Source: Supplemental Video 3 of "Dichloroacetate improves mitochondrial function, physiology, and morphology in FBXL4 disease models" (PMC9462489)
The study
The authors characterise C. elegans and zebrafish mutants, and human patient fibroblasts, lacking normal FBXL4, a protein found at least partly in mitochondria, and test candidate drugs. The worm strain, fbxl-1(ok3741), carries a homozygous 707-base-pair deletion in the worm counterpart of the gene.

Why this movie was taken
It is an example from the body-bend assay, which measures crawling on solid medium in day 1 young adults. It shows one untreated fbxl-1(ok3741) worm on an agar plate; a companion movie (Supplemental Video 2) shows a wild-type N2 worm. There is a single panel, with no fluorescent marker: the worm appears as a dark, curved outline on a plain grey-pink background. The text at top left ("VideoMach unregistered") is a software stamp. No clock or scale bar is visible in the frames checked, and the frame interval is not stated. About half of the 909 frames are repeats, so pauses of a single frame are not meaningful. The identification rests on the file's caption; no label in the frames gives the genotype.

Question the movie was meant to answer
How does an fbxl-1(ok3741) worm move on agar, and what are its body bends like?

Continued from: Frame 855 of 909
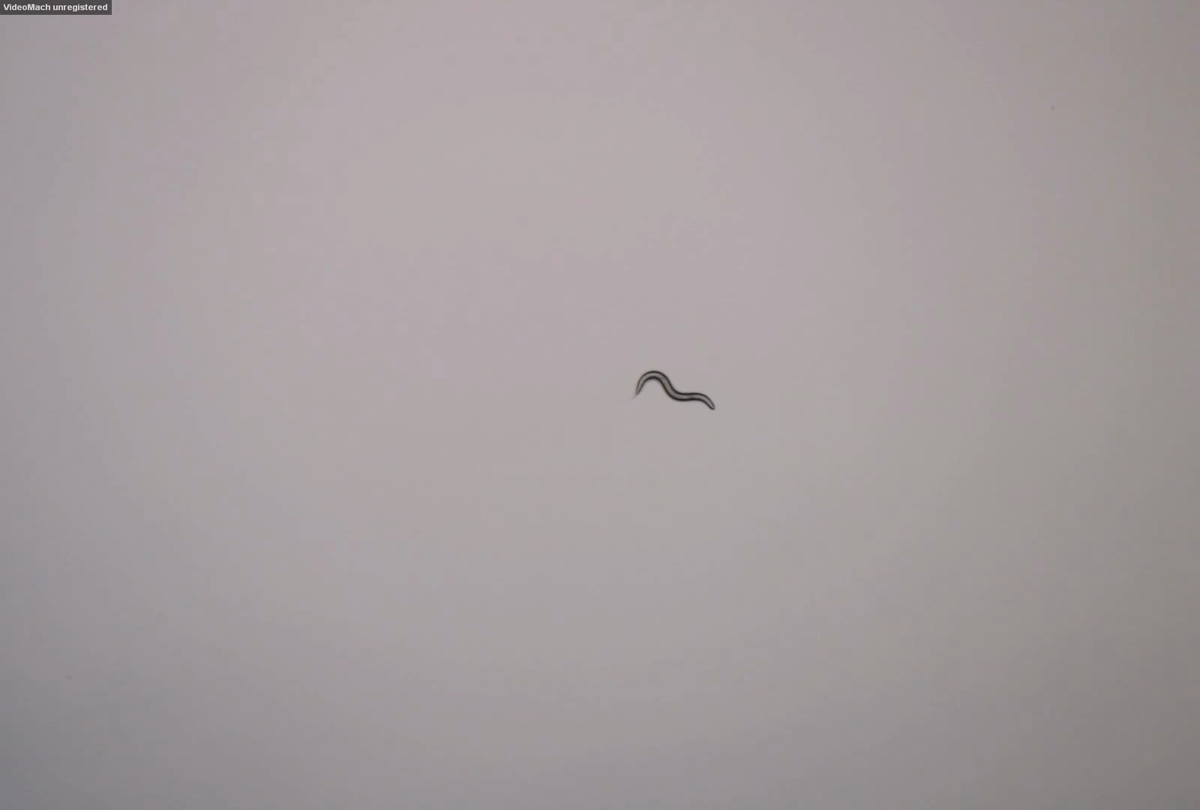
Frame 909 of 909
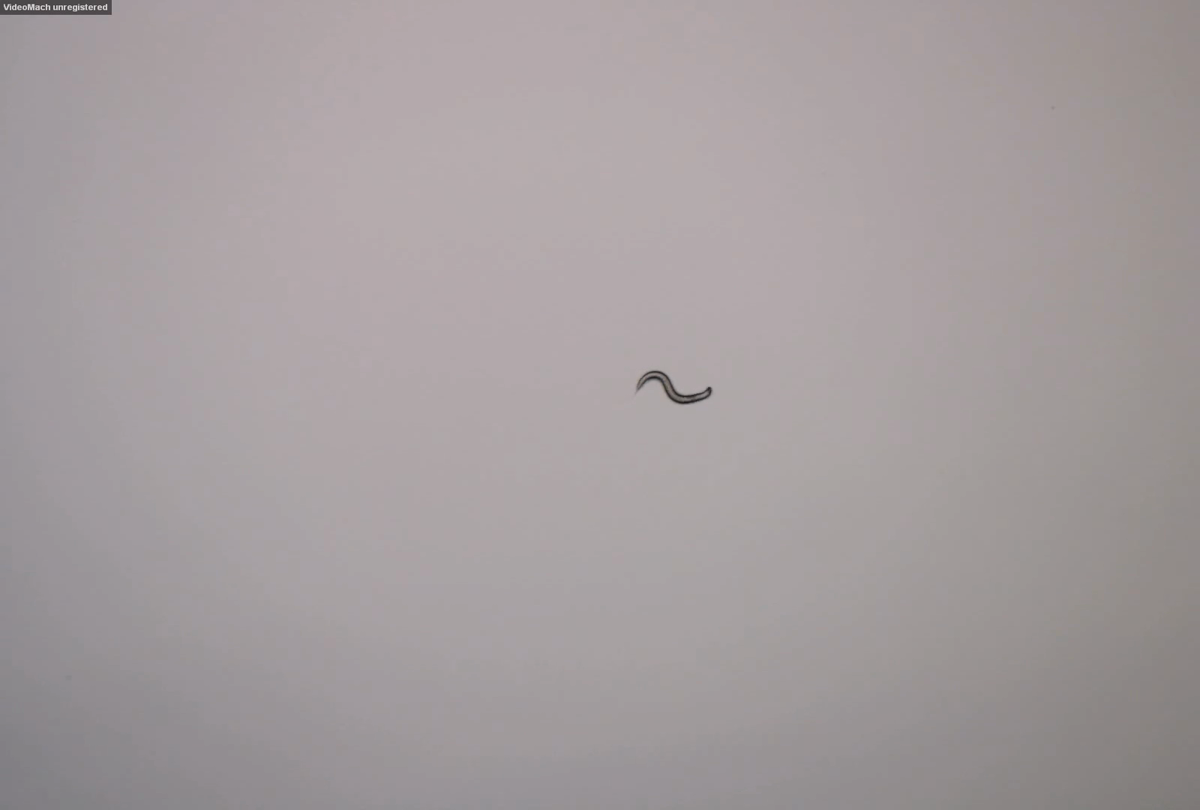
The worm ends the movie still nearly idle in the body, but its head makes one quick, large swing. The tip first straightens, dips again to the same side, and then sweeps through about a right angle or more to the opposite side, ending in a small upturned curl. The neck bend built just before starts to pass backward as the body creeps, reaching about a fifth of the way along by frame 871. It goes no farther: the swing then erases it, and the anterior merges with the same-sense bend behind into a simple S. The rear bends stay in place while the tail creeps forward by no more than about a twentieth of a body length.

SMD and RMD neurons have probably switched dominance between the opposing head muscles, before B-type neurons could carry the earlier bend along the body. The swing's speed argues against generally slow head muscle.

Across the movie, this mutant makes coordinated waves both ways and deep bends, but its forward crawling is intermittent, with pauses and short reversals. Weak or intermittent forward drive would fit. Nothing here reports neural activity or energy, so limited energy in neurons or body muscle, or ordinary local searching, remains equally open.

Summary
Alternating dorsal and ventral muscle contraction makes the bends, and the worm's grip on the agar turns a travelling wave into crawling. In worms generally, AVA/A-type neurons drive backward waves, AVB/B-type neurons drive forward waves [PMC5780044], and head motor neurons steer. The movie has no clock, so times are frame numbers.

This worm began by reversing (to about frame 31), then held its body still while the head hooked and uncurled. Its longest forward run, about 0.85 body length, lasted from about 87 to 257, with a near-stop around 171–187. Short reversals followed at about 257–283 and 403–427, the second leading into a hooked turn, which another reversal (about 489–515) undid by 541. It then paused with the head moving, backed up around 587–603, paused again, and backed up from about 657 to 685. A second deep turn with forward travel followed by 717 but largely opened out by 781. From 781 to 909 the body crept while the head kept swinging. Net displacement was about 0.8 body length.

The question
This worm makes coordinated body bends, passing waves tail to head (frames 1–31) and head to tail (111–257, 283–403), with little slip. Its bends are not shallow: relative to body length they are at least as sharply curved as those of the wild-type worm in the companion movie. What differs is how often a bend is carried along the body. In 429 distinct images the wild-type mid-body changes bend direction 27 times; here it does so about 9 times in 455 distinct images, some of them while reversing. The wild-type worm covers about four body lengths in its first 299 images without a visible reversal, before the field of view is shifted. It slows at times but keeps passing bends back. This matches the authors' caption, which says the mutant hesitates and does not complete a maximal body bend; here that looks like incomplete propagation rather than weak curvature.

Neither movie shows a clock, so equal image counts need not mean equal time, and a rate in bends per minute cannot be given. One animal of each kind cannot represent a strain, and crawling alone cannot separate neural, muscular or energetic causes.

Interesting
Head swings often fail to become body waves (about 31–87, 541–577, most of 601–677, 781–909). Weak B-type drive, or limited energy in body muscle or neurons, could explain this; so could ordinary pausing. In mammalian cells, losing FBXL4 raises NIX and BNIP3 and increases mitophagy [PMC10308361, PMC10308357], one possible route to an energy shortage, but nothing here tests it. I am confident of the uncoupling, but not of its cause. Calcium imaging of AVB, B-type neurons and muscle, with tissue-specific FBXL-1 rescue, would test it.

Six backing episodes occur, and three deep head turns are undone (by 111, 541 and 781). Command-circuit balance may favour switching, or the worm may be searching locally: food controls how worms divide their time between roaming and dwelling [PMC2762077]. The contrast with the companion worm makes a real difference plausible, but confidence is low to moderate with one animal each. Blind scoring of many mutants and wild types, on and off food, would test it.

Fast movement persists beside slow: the best short forward bouts (about frames 215–257) advance faster per image than the wild-type worm's typical pace, relative to body length, and a large quick head swing comes near the end. The deficit may therefore lie in sustaining activity rather than in peak contraction. Confidence is moderate to low, because the recording rates are unknown. Clocked tracking, swimming endurance tests and ATP sensors in muscle and neurons could check this.

